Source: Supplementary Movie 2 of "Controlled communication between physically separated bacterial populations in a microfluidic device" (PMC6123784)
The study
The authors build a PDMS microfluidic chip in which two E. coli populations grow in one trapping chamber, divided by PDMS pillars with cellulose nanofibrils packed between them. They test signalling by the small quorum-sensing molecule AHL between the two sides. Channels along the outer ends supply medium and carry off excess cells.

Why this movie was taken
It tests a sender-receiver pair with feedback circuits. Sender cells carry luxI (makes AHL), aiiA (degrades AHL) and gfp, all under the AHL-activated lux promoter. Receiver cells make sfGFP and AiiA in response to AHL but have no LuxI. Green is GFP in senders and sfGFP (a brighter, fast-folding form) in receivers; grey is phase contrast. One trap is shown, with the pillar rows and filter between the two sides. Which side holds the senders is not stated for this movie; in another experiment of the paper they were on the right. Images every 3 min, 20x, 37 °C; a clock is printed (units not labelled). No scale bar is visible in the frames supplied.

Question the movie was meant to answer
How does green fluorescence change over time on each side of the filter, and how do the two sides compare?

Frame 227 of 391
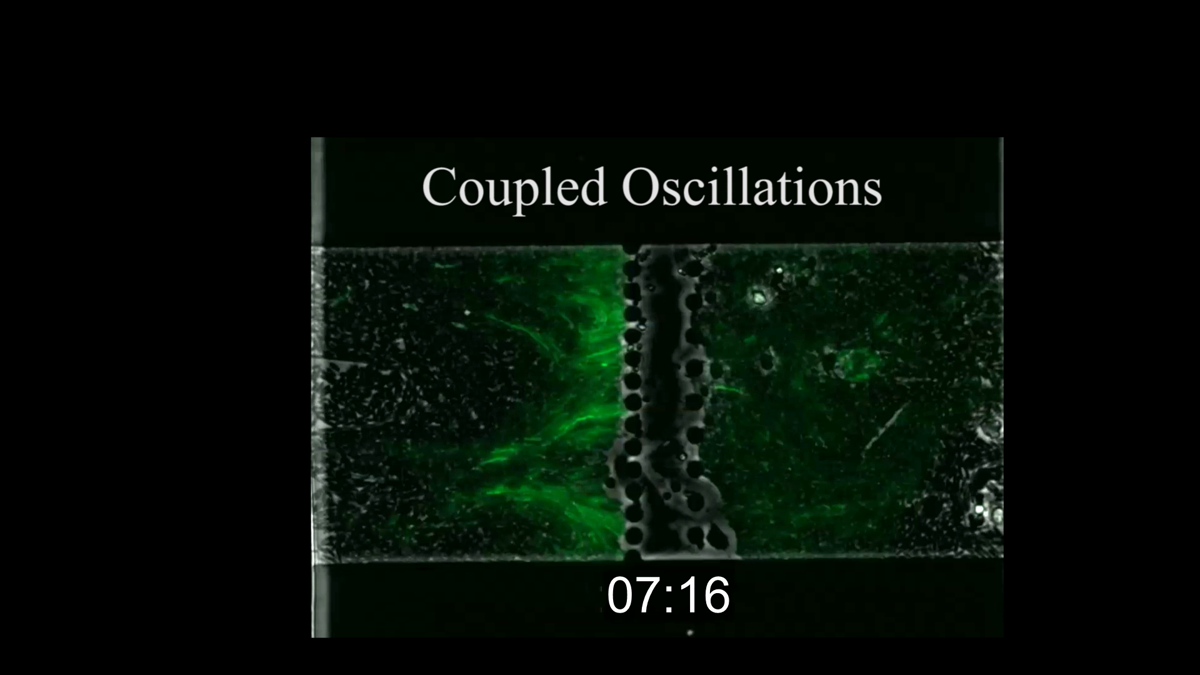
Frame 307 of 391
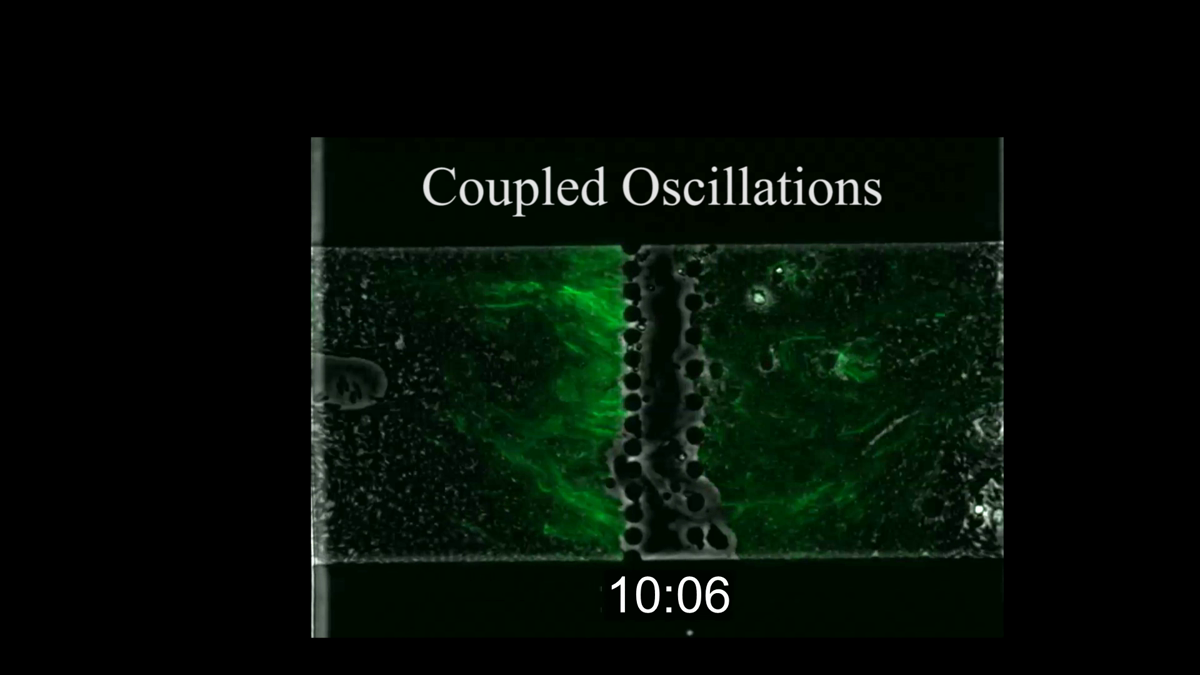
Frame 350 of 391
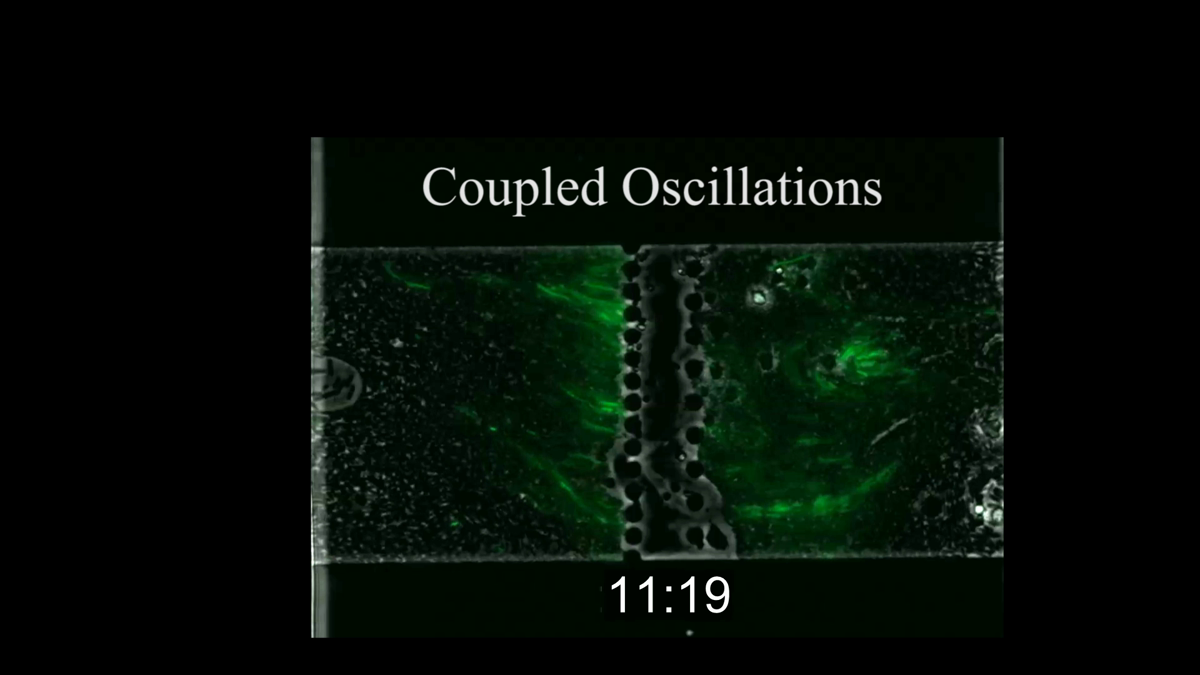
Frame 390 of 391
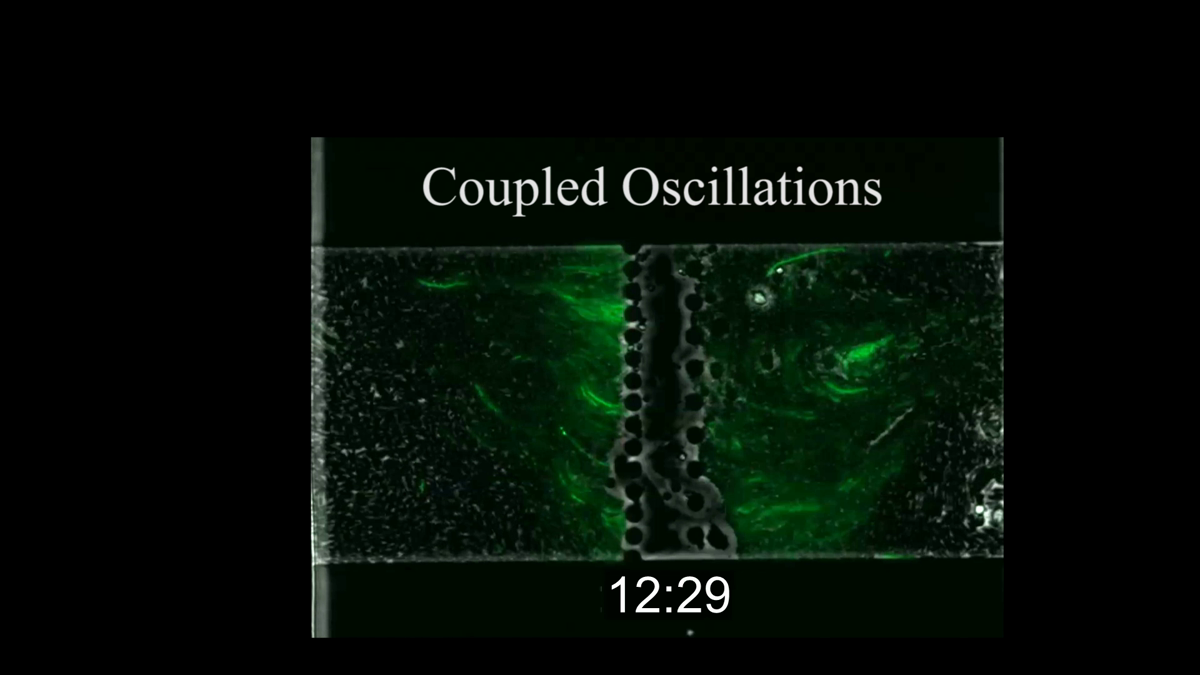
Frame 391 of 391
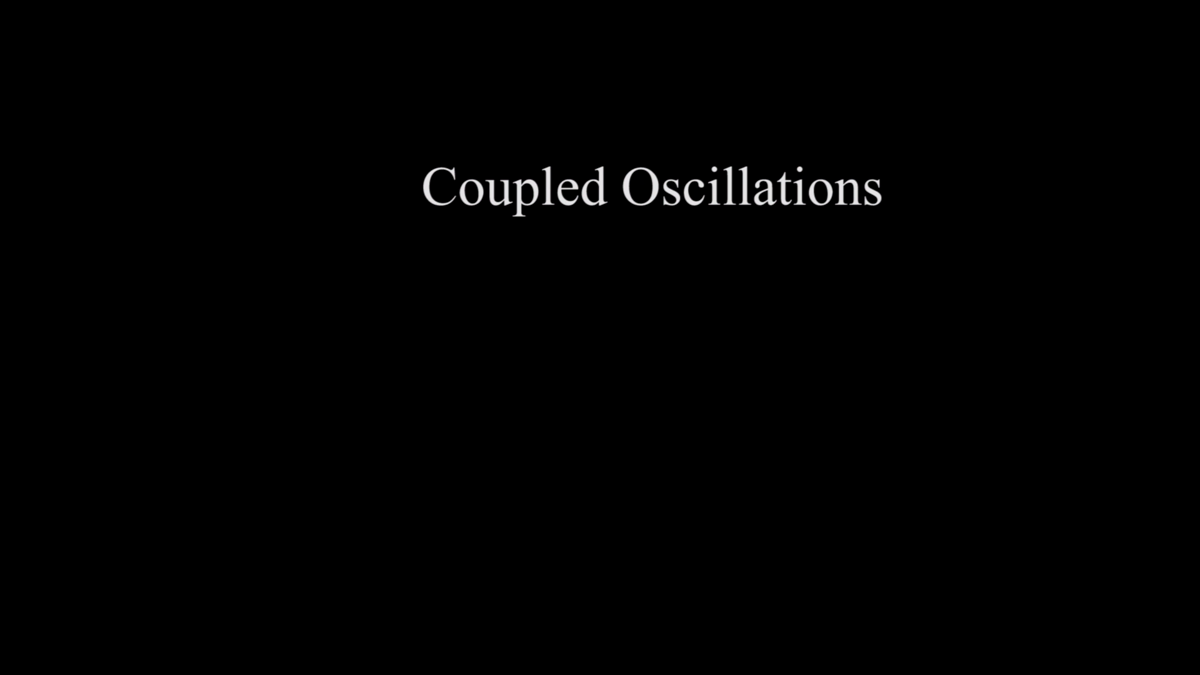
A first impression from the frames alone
A sharp-edged stream of senders fires early for several cycles, as if early firing were inherited. Seen: at frames 307-313 and 346-350 a thin stream is lit while the senders beside it are dark. It runs from near the filter along the lines of cell movement, and it is still the brightest lane at frame 357 when the rest switch on. The stream is little evident in early cycles. Established: AHL is small and diffuses quickly over a few cell widths, so an AHL pocket should not have edges this narrow in moving cells. Inference: a founder lineage near the filter keeps feeding the stream with cells that have a lower AHL threshold, for example through a changed luxI/aiiA plasmid ratio, reduced AiiA, or slower GFP loss. Such a lineage would act as a living pacemaker and could explain why ignition left the filter half without any change in flow.

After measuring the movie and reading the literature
Part of a bright bacterial stream brightens first
In one chamber of engineered bacteria that flash together about every 70 minutes, a thin stream of cells stayed partly lit between the last flashes, and its inner part brightened a few minutes before most neighbours in the last three of ten restarts.

Inheritance, the heart of the finding, could not be tested: there is no lineage marker, the cells are not resolved, and nothing was re-cultured. One test also went against it, as described below.

The bright stream itself is real. On the sender side, which Fig. 3a places on the right, it starts at the lower filter corner and follows the drift of cells. In the last three dark phases it is 1.5 to 2 times as bright as its flanks; in the seven before, 1.1 to 1.4 times. Much of this light is left over from the previous pulse, since tracked blobs never go dark.

Part of the stream also fires early. In the last two full dark phases 6 of 9 bright lane blobs led the sender population by at least 1.5 frames (about 3 minutes), against 1 of 15 bright blobs elsewhere. Blob A turned upward about 11 minutes before its flanks. The third restart, seen only at its beginning, again rises most on the lane. Earlier, the lane had no lead: 3 of 20 blobs, against 16 of 61 elsewhere. Averaged over the lane the lead is 1 to 3 frames, close to the time resolution.

Is it a property of the cells or of the place? Comparing the lane with 15 sideways-shifted copies, the lead was strongest at the corner in one cycle and 30 to 100 pixels downstream in the next, as expected if it rides with drifting cells. But the outermost segment ranked 7 of 16 both times. A trait passed to all cells of the stream should show there too. A second bright, early patch sits at a fixed post (5 of 8 blobs leading), and the corner was bright at frame 1, so a local niche remains possible.

The lead fades over tens of pixels either side, more than blur gives. Recruitment of neighbours by extra AHL would explain this but was not measured. It also argues against leaked receivers, which lack LuxI, although Supplementary Fig. 4a shows that leaked cells form similar streams.

luxI and gfp share one plasmid and aiiA is on another, so a shifted plasmid ratio is plausible and untested.

The paper shows trap averages and sender-receiver timing only. Inherited variation in synthetic oscillators is known (PMC4692282). What is left as new is a cell stream that appears to lead a quorum-coupled oscillator, in one trap, at three of ten restarts. Danino et al. could not be read.

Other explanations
1. Slow GFP loss only (about 18%). For: neighbours plus a near-constant offset of 15-25 counts describe most of the lane; 3 of 9 late lane blobs do not lead. Against: blob A's excess grows 34->68 counts between frames 332 and 347, before the flanks rise.

2. Fixed niche at the filter corner or local conditions in the lower half (about 20%). For: corner bright in frames 1-40, on and off later; at trough 310 the earliest segment is the corner itself; the post patch is bright and early at a fixed structure, 5 of 8 blobs leading. Against: at 347 the earliest segments are 30-100 px away; dim lanes also start near this corner.

3. Receivers leaking through the filter (about 12%). For: the stream starts at the filter, and Supplementary Fig. 4a shows leaked cells entering the sender side as green streams at 12-18 h under loose packing; sfGFP is brighter and faster. Against: receivers lack LuxI and make AiiA, so they should not ignite neighbours; the lane does not overgrow; left-side receivers rise 1-5 frames after senders.

4. Blur, compression, bleed-through, repeated frames (about 5%). At frame 347 pixels 9-16 px from blob A exceed the far flank by 6 counts, against 68 for the blob. Repeated frames affect all positions alike but limit timing to about 1.6 frames.

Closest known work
Nearest opened: PMC4692282 (passages read): synthetic E. coli oscillator in tracked lineages; amplitude varies strongly, sisters stay correlated for tens of minutes, and modelling needed lineage-dependent parameters such as plasmid copy number. Same: inherited variation in an oscillator. Left as new: a quorum-coupled population in which a cell stream appears to lead its neighbours.

PMC4726700 (passages read): lux sender-receiver E. coli, subpopulations with different induction found by lineage tracking. Differs: no oscillation, no leading cells.

PMC7228966 (passages read): separated consortium and two-strain oscillator with AiiA; about distance, not lineages.

PMC7314552 (abstract only): local pacemakers set where mitotic waves start in frog egg extract.

PMC11246452 (abstract only): heterogeneous, slowly decaying single-cell quorum response in P. aeruginosa.

PMC4309448 (abstract only): stochastic AHL production in P. putida acting mainly on the producer.

Danino et al. 2010, the original circuit paper, could not be opened, so where its pulses start was not checked.

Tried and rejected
Stream is noise: rejected (1.5-2-fold contrast in three troughs). Lead comes from picking bright pixels: random starts with the same tracker give median lag 0.2, 10-90% -1.5 to +1 at trough 347, and other bright blobs lead in only 1 of 15 cases in the last two troughs. Stream only late: rejected, weaker streaks exist earlier. Lane leads in all cycles: rejected (3 of 20 earlier blobs; 16 of 61 elsewhere). Whole stream early: rejected, outer end ranks 7 of 16 twice. Lane the only pacemaker: rejected, the post patch leads at 233 and 310. A stricter in-lane test gave median lags of only -1.2 at 310 (4 blobs) and -1.0 at 347 (6 blobs), close to the random spread; the mean lead is modest.

